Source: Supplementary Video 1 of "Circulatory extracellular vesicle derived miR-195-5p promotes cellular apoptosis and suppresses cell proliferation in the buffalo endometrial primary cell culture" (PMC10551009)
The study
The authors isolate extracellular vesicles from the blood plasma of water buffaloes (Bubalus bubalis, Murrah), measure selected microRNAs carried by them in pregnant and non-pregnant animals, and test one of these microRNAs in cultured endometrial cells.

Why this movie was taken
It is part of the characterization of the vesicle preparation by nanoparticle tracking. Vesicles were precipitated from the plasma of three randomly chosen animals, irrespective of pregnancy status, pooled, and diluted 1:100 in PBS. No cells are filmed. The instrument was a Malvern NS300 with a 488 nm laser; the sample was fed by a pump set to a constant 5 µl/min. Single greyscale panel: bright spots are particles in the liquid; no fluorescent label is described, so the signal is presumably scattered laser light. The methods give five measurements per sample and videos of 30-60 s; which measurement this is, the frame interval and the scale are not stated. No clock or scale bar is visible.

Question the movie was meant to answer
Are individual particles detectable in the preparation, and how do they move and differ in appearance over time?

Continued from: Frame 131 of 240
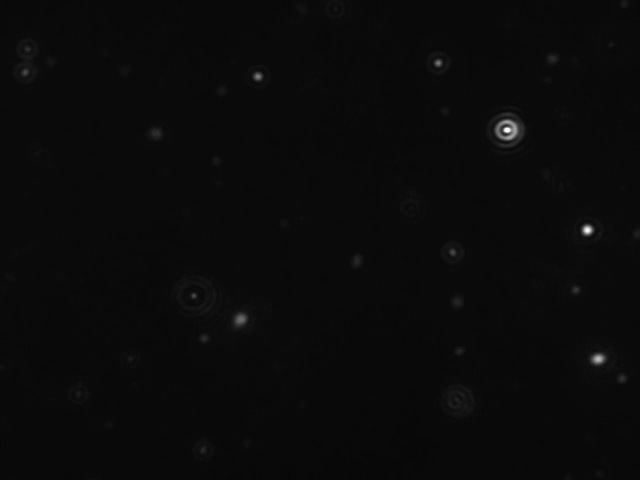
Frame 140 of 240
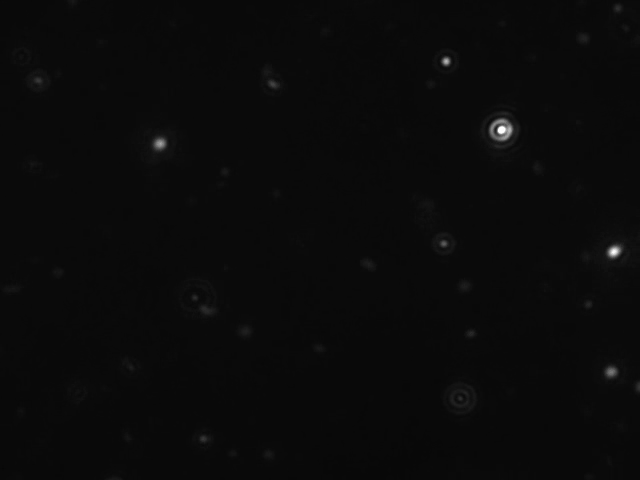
The particles are still diffusing independently, but the wide-ringed one at lower left now looks more irregular: it nearly vanished twice and returned both times in almost the same place with its ring unchanged in width, while the upper-right ringed particle stayed intense. A change in focus should alter the ring, so tumbling is now the likelier cause, although at the beam's margin small depth shifts could suffice.

Its bright neighbour dimmed within two frames, recovered to its brightest midway, then dropped at once and kept fading. The recovery shows that the first dimming was not a lasting exit; tumbling or a brief shift in depth could explain it, while the later fade fits leaving the lit layer. A weak scatterer at upper left brightened midway and stayed bright, as entry in depth would produce. A weak particle near upper centre approached a stronger one, merged with it in the image and now appears on another side, so they were probably crossing, not bound.

About twice as many particles shifted toward the bright pair's side as away, in both halves of the field. This fits weak pump drift, although several still moved the opposite way.

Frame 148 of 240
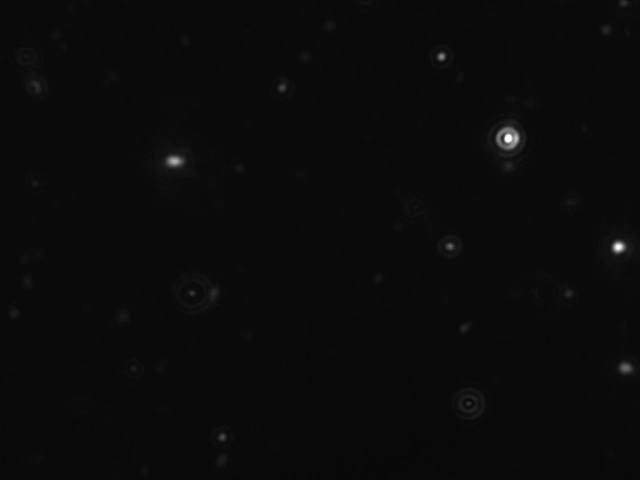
The particles are still diffusing independently, and the wide-ringed one at lower left again behaves like an irregular scatterer: it dimmed, flared, dimmed and flared within a few frames, then settled at intermediate brightness, almost without moving sideways and with its ring the same width throughout. Its weak neighbour stayed visible through the dimmest phases, so the laser did not cause this. Tumbling fits best, although small depth shifts at the beam's margin could look similar.

The strong upper-left scatterer brightened over the first few frames, then faded again, so its earlier brightening was not the lasting exchange I described. Movement in depth is probable, but it ended stretched along its last step, so motion during the exposure also spread its light.

The particle near upper centre no longer has its weak companion beside it, supporting a crossing rather than binding. More than twice as many particles again shifted toward the bright pair's side, consistent with slow pump drift, yet a weak one travelled against it to beneath the upper-right ringed particle.

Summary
Cells shed extracellular vesicles into the blood as membrane packets that can carry microRNAs. Here, particles precipitated from pooled buffalo plasma diffuse passively in PBS, driven by water impacts. The movie shows no clock, so times are frame numbers.

From frame 34 the preparation was dispersed, with very unequal scattering. Neighbours took independent, often opposite paths throughout. Other particles appeared, faded or changed rings as they probably moved in depth, for example in frames 43-55 and 73. Close pairs merged in the image and then parted (36-40, 78-93, 110-117), so I saw no proven lasting binding.

A weak shared drift runs beneath the jitter. Averaged over all trackable particles it is only about a seventh of a typical random step, which is why short intervals sometimes seemed to lack or reverse it (65-73, 99-104). It keeps nearly the same speed in frames 1-33, 34-148 and 149-240, appears in both halves of the field, and has little or no counterpart across it. Slow pump flow is the likely cause, though the movie cannot exclude another bulk current. For a single particle the drift overtakes diffusion only after roughly fifty frames. I followed individual events only from frame 34 to 148.

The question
The movie answers clearly that individual particles are detectable: frames 34, 58 and 148 each show a few dozen separate scatterers, from intense to barely visible. It also shows how they move: independent jitter (34-43, 65) with a steady weak drift that emerges only when many steps are pooled.

Differences in appearance are clear, but their causes are only partly resolved. Changing rings and gradual fading fit depth changes, brief streaks fit motion during exposure (60-65), and flicker with an unchanged ring favours tumbling (117-148). The brightest ringed particle took steps with about half the typical variance, so it is probably among the larger ones. Without frame interval or scale I cannot calculate absolute sizes or concentration, and scatter alone cannot show which particles are vesicles, what microRNA they carry, or any pregnancy effect.

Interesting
1. One wide-ringed particle at lower left repeatedly nearly vanished and returned with little sideways movement (122, 129, 133, 137), its brightness changing up to ninefold while its ring kept the same width. It also diffuses slowly. It could be a large tumbling aggregate or irregular vesicle; confidence is moderate, because the beam margin could mimic this. Polarised-scatter tracking would test rotation, and cryo-electron microscopy would show whether such shapes exist.

2. Repeated close approaches left no lasting pairs (68, 86, 117). The particles may resist aggregation at this dilution, although many probably passed at different depths. Confidence is moderate. Three-dimensional tracking across dilutions and storage times would test it.

3. Strong scatter did not mean slow movement: among the longer tracks, scatter and step size were almost unrelated. The preparation may mix vesicles with lipoproteins or protein aggregates of different refractive index; in plasma, large lipoproteins overlap vesicles in size, outnumber them and scatter more for their size (PMC10366660). Confidence is low, because position in the beam also changes brightness. Tracking that measures size and refractive index together, with CD63/CD81 and apolipoprotein labelling, would test it; lipophilic dyes also stain lipoproteins, and lysis controls have proved inadequate (PMC10366660).

